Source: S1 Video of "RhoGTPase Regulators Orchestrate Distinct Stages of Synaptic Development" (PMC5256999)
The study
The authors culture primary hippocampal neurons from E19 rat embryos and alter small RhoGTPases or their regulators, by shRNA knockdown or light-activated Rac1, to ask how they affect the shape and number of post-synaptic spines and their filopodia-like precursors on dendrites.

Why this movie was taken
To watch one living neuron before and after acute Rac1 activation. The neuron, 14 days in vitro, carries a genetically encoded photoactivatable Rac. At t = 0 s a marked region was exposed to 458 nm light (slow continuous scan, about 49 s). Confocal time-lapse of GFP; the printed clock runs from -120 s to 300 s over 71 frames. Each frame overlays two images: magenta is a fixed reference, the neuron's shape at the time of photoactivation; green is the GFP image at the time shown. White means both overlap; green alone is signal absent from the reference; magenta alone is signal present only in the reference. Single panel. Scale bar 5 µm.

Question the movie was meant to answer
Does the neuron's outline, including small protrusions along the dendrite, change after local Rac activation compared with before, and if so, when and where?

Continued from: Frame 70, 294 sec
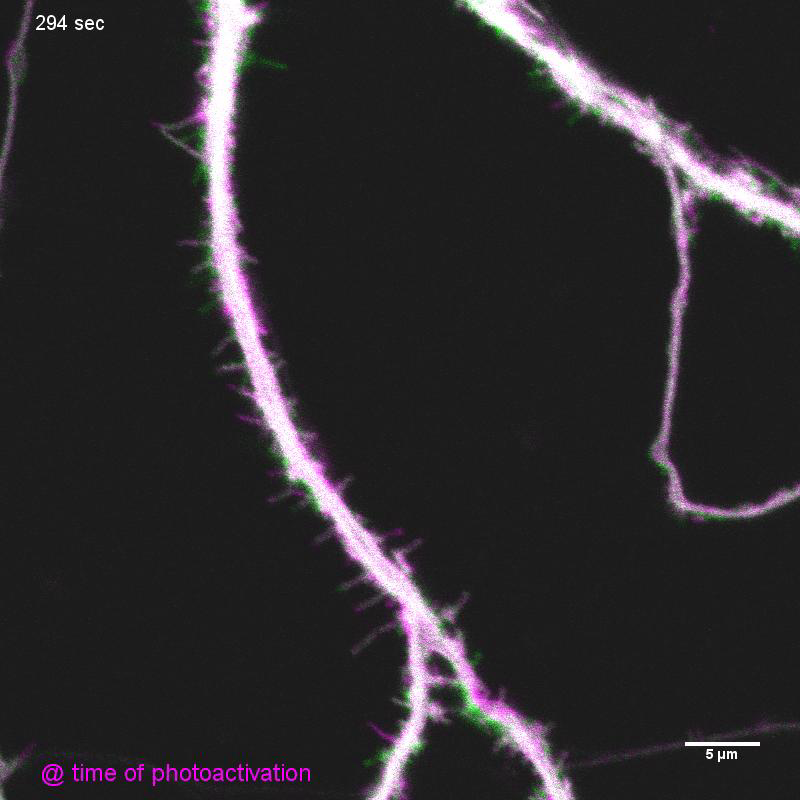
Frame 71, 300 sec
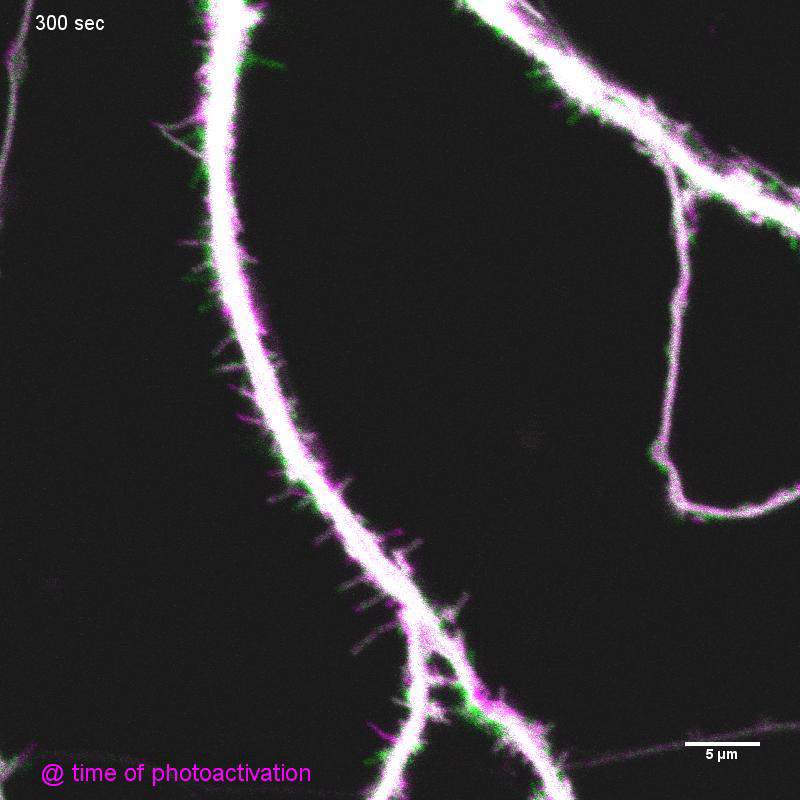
The dendrite does not visibly reshape in these last 6 s. The shafts and fork hold their course, the long filopodium on the upper shaft keeps its roughly 3 µm length, and the lit segment still forms no sheet or spine-like head. The near and distant dendrites look brighter, but the fixed reference brightens by the same fraction, so this is a change of display and not swelling or new GFP. Faint stubs near both edges of the lit segment remain, little changed.

What lasts after five minutes is a modest exchange of filopodia: a few reference-only ones, including one on a branch below the fork, remain withdrawn or displaced, while a few new ones persist elsewhere. The microtubule-rich shaft is probably stable while actin-based protrusions turn over individually. This one neuron shows no broadening where Rac was switched on, and only a suggestive excess of small, mostly short-lived protrusions beside that site. Without a readout of Rac activity or a control without the pulse, neither a real local effect nor chance can be excluded.

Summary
The dendrite pairs a stable shaft, probably microtubule-supported, with thin filopodia, the presumed spine precursors. In other work, actin assembly extends filopodia and rearward flow or disassembly withdraws them; Rac1 adds branched actin through WAVE and Arp2/3, which dendritic filopodia also need to start (PMC9998662).

From -120 to -6 s, before the pulse, filopodia grew, shifted and withdrew individually, at up to about 1.4 µm per minute, but none that lasted appeared at the segment to be lit or within about 4 µm of it. At 6 s the lit segment's GFP was down by about a quarter, probably bleached; two thirds of the loss recovered by 60 s and nearly all by 90 s. A new filopodium beside the looping one, above the lit segment, appeared as a blur at 18-24 s, was clear at 54-66 s and was gone by 96 s. One about 3 µm long just below the lit segment was a haze at 132 s, sharp by 168 s and a stub by 228 s. Small protrusions appeared at both edges of the lit segment late, at about 250-260 s. Farther up the shaft, a stub from 48 s grew to about 3 µm by 156-168 s and lasted to 300 s. Halfway to the fork, a short finger enlarged from 84-96 s and faded by 294 s. The shafts kept their form throughout.

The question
The movie answers partly. The outline does change after the pulse, in its protrusions and not in the shaft. The lit segment forms no sheet or spine-like head. But within about 4 µm of it, lasting new protrusions go from none in the roughly 100 s baseline examined to about two or three in each equal period afterwards, while the lower dendrite gains about four before and one to three after. This is suggestive of a local Rac effect and is not explained by a general rise in turnover.

It is not proof. The events are few enough for chance clustering. The long filopodium probably swung into focus, so its time of growth is unknown. Another long one arose nearly 8 µm above the light. Imaging light may have activated some Rac throughout, as repeated two-photon imaging probably did in other neurons (PMC12658306). One cell, no readout of Rac activity, no unlit control and focus changes prevent a firm conclusion.

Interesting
1. Some filopodia endure while neighbours turn over. The looping filopodium and several near the fork largely keep their shape from -120 to 300 s. They may be anchored by adhesion or axonal contact. Persistence is fairly certain, anchoring is a guess. Test: label axons, presynaptic vesicles and PSD-95, and compare lifetimes with and without contact.

2. A filopodium can leave its place and return. One about 6 µm below the lit segment is off its reference outline from 6 s but matches again by about 264 s, and it had also shifted before the light. Halfway to the fork, a protrusion fades before the light and another grows at the same site after it. Pivoting and reuse of sites could let a dendrite sample more axons. Moderately sure; focal tilt could mimic both. Test: fast three-dimensional imaging with an actin marker, with and without myosin inhibition.

3. One branch below the fork bends slightly sideways, already moving that way before the light and still offset at 300 s, so the pulse did not start it. Local tension or adhesion might move it. Fairly sure of the shift, unsure of the cause. Test: track substrate beads and microtubules, then sever nearby contacts by laser.

